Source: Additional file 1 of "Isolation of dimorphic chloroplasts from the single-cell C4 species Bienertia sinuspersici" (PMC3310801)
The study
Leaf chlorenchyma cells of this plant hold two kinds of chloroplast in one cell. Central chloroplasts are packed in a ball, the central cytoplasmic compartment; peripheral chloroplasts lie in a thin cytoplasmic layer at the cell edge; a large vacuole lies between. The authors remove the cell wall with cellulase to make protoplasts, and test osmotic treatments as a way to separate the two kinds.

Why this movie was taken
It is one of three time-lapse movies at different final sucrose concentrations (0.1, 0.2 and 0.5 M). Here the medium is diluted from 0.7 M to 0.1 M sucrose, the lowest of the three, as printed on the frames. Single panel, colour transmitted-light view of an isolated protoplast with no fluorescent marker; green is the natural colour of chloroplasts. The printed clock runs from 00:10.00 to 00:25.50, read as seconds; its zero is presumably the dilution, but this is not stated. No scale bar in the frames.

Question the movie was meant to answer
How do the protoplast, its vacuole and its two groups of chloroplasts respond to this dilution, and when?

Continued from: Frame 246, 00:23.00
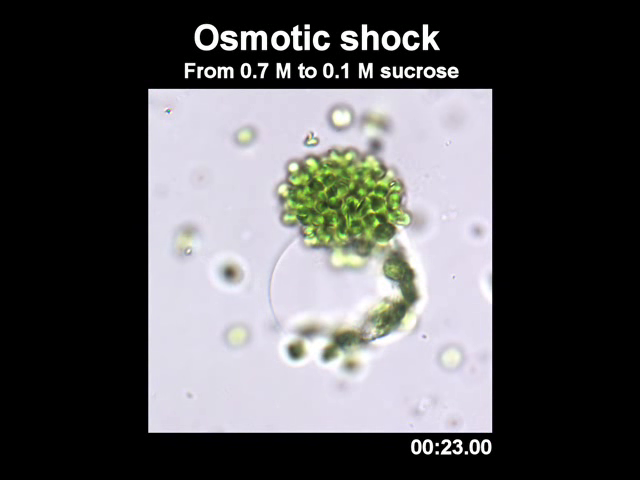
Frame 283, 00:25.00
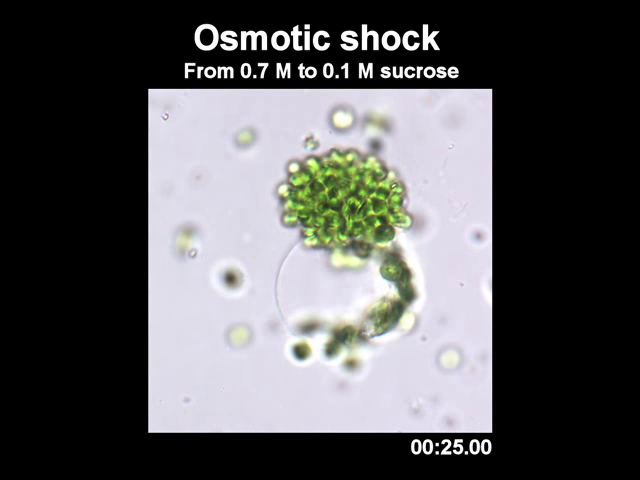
The vacuole is still deflating at a slow, steady pace, narrowing by roughly 6% over these two seconds. The bare tonoplast does most of the moving and keeps its smooth curve, while nearby free chloroplasts shift much less in that direction; one moves mainly along the vacuole rather than with the membrane. Flow therefore cannot explain this retreat, which settles the doubt left by the previous step. A small, persistent tonoplast leak remains the best fit, though no hole is resolved. Since shrinkage began the width has fallen by about a third; if depth and length followed, roughly 70% of the volume has gone.

The outermost far-side peripheral chloroplast slides toward the beaded flank almost as far as the bare membrane moves, and its neighbours shift less. Flank chloroplasts also draw slightly inward, so that cytoplasm was not quite fully gathered, as I had suggested.

The central chloroplasts remain one stationary, cohesive ball, still tethered at the shoulder. Plasma-membrane rupture and loss of vacuole sap have still not separated the two groups.

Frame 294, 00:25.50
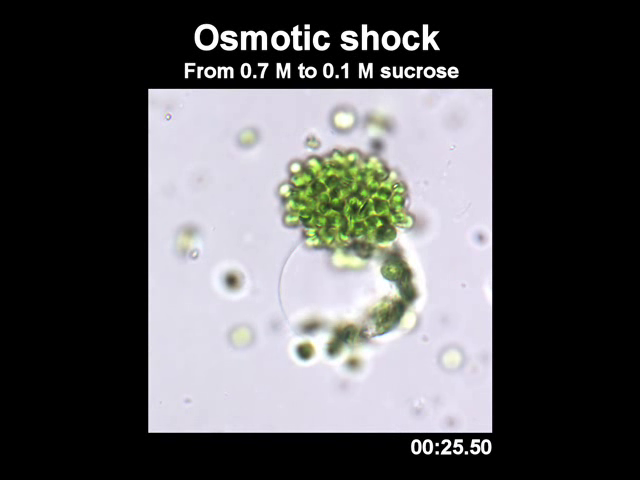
The vacuole is still slowly losing volume as the recording ends, narrowing by about 1% in this half second. The central chloroplasts and beaded flank shift together by a small distance, and free chloroplasts move the same way by a little more. Whole-cell drift in gentle flow or a slight shift of the view could explain this. The bare tonoplast moves about twice as far as the ball, with its curve still smooth. A weak, persistent sap leak fits, with osmotic entry still not overtaking it, though flow may contribute. The outermost far-side peripheral chloroplast also moves farther than the flank, so slack is probably still gathering there.

In this cell, then, dilution produced abrupt enlargement, probable plasma-membrane rupture and expulsion of the central compartment between about 12 and 14.5 s, followed by at least ten seconds of gradual vacuole deflation. The central chloroplasts remain one cohesive ball, still tethered to the peripheral group. Expulsion displaced the two groups without separating them, so recovering each would probably need further dispersal of the cytoplasm.

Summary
This protoplast holds a complete C4 pathway in one cell. From other work, the outer cytoplasm makes C4 acids and the central compartment releases and refixes their CO2 (PMC9824431). Without a wall, only membranes resist osmotic water entry. From 10 to 11.5 s the cell kept its size, with the central chloroplasts balled inside the vacuole and the peripheral ones against the edge. At 12 s the marginal granular cytoplasm was flattened under a clear dome. By 12.5 s the outer cytoplasm beside it had parted, probably with a torn plasma membrane, and by 13 s the outline was about 15% wider. The central compartment left by that side as one ball from 13.5 s and was almost entirely out by 14.5 s. The vacuole stayed round, so its tonoplast was probably intact then. After 14.5 s it shrank, quickly at first and then slowly, losing about a third of its width by 25.5 s, probably through a small sap leak. The peripheral chloroplasts gathered on one flank, still tethered to the central ball.

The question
Partly answered. After little change to 11.5 s, the protoplast responded within about 2.5 s: a dome and displaced cytoplasm (12 s), parting of the outer cytoplasm (12.5 s), fast enlargement (13 s), and expulsion of the central compartment (13.5 to 14.5 s). The vacuole outlasted the probable plasma-membrane rupture, then deflated without bursting (after 14.5 s to 25.5 s). The central chloroplasts stayed together, while the peripheral chloroplasts slid along the vacuole and bunched. The two groups were displaced but not separated.

In the paper's 0.2 M movie another protoplast follows the same order more slowly: a gap opens in the outer cytoplasm, then the ball leaves. The delay after dilution is uncertain because neither the clock's zero nor the local sucrose is known. No tear edge or leak is resolved, depth is unseen, and this is one cell.

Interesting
1. The central ball stays cohesive outside the cell for over 10 s. Cytoskeleton or other links probably bind its chloroplasts. Cohesion is clear; its cause is a guess. Test by treating protoplasts with actin- or microtubule-disrupting drugs before dilution.

2. The ball becomes roughly a quarter wider, mostly while it is being expelled (13 to 15 s), and its chloroplasts become easier to tell apart. Release from confinement may let it flatten or loosen, or its chloroplasts may swell in dilute medium. The widening is fairly certain, the cause is not. Test with confocal volumes of single chloroplasts, and by diluting isolated central compartments.

3. The vacuole shrinks in dilute medium, while its bare membrane stays smooth and slack seems to gather under the chloroplast-bearing cytoplasm. A persistent leak, perhaps helped by cytoplasmic recoil, could explain this. In the 0.2 M movie the vacuole narrows by only about a tenth or less over some 30 s, so deflation this fast does not simply follow from losing the central compartment. The narrowing is clear; the leak is moderately likely. Test with a tonoplast marker, a vacuolar dye and three-dimensional imaging, with and without actin disruption.

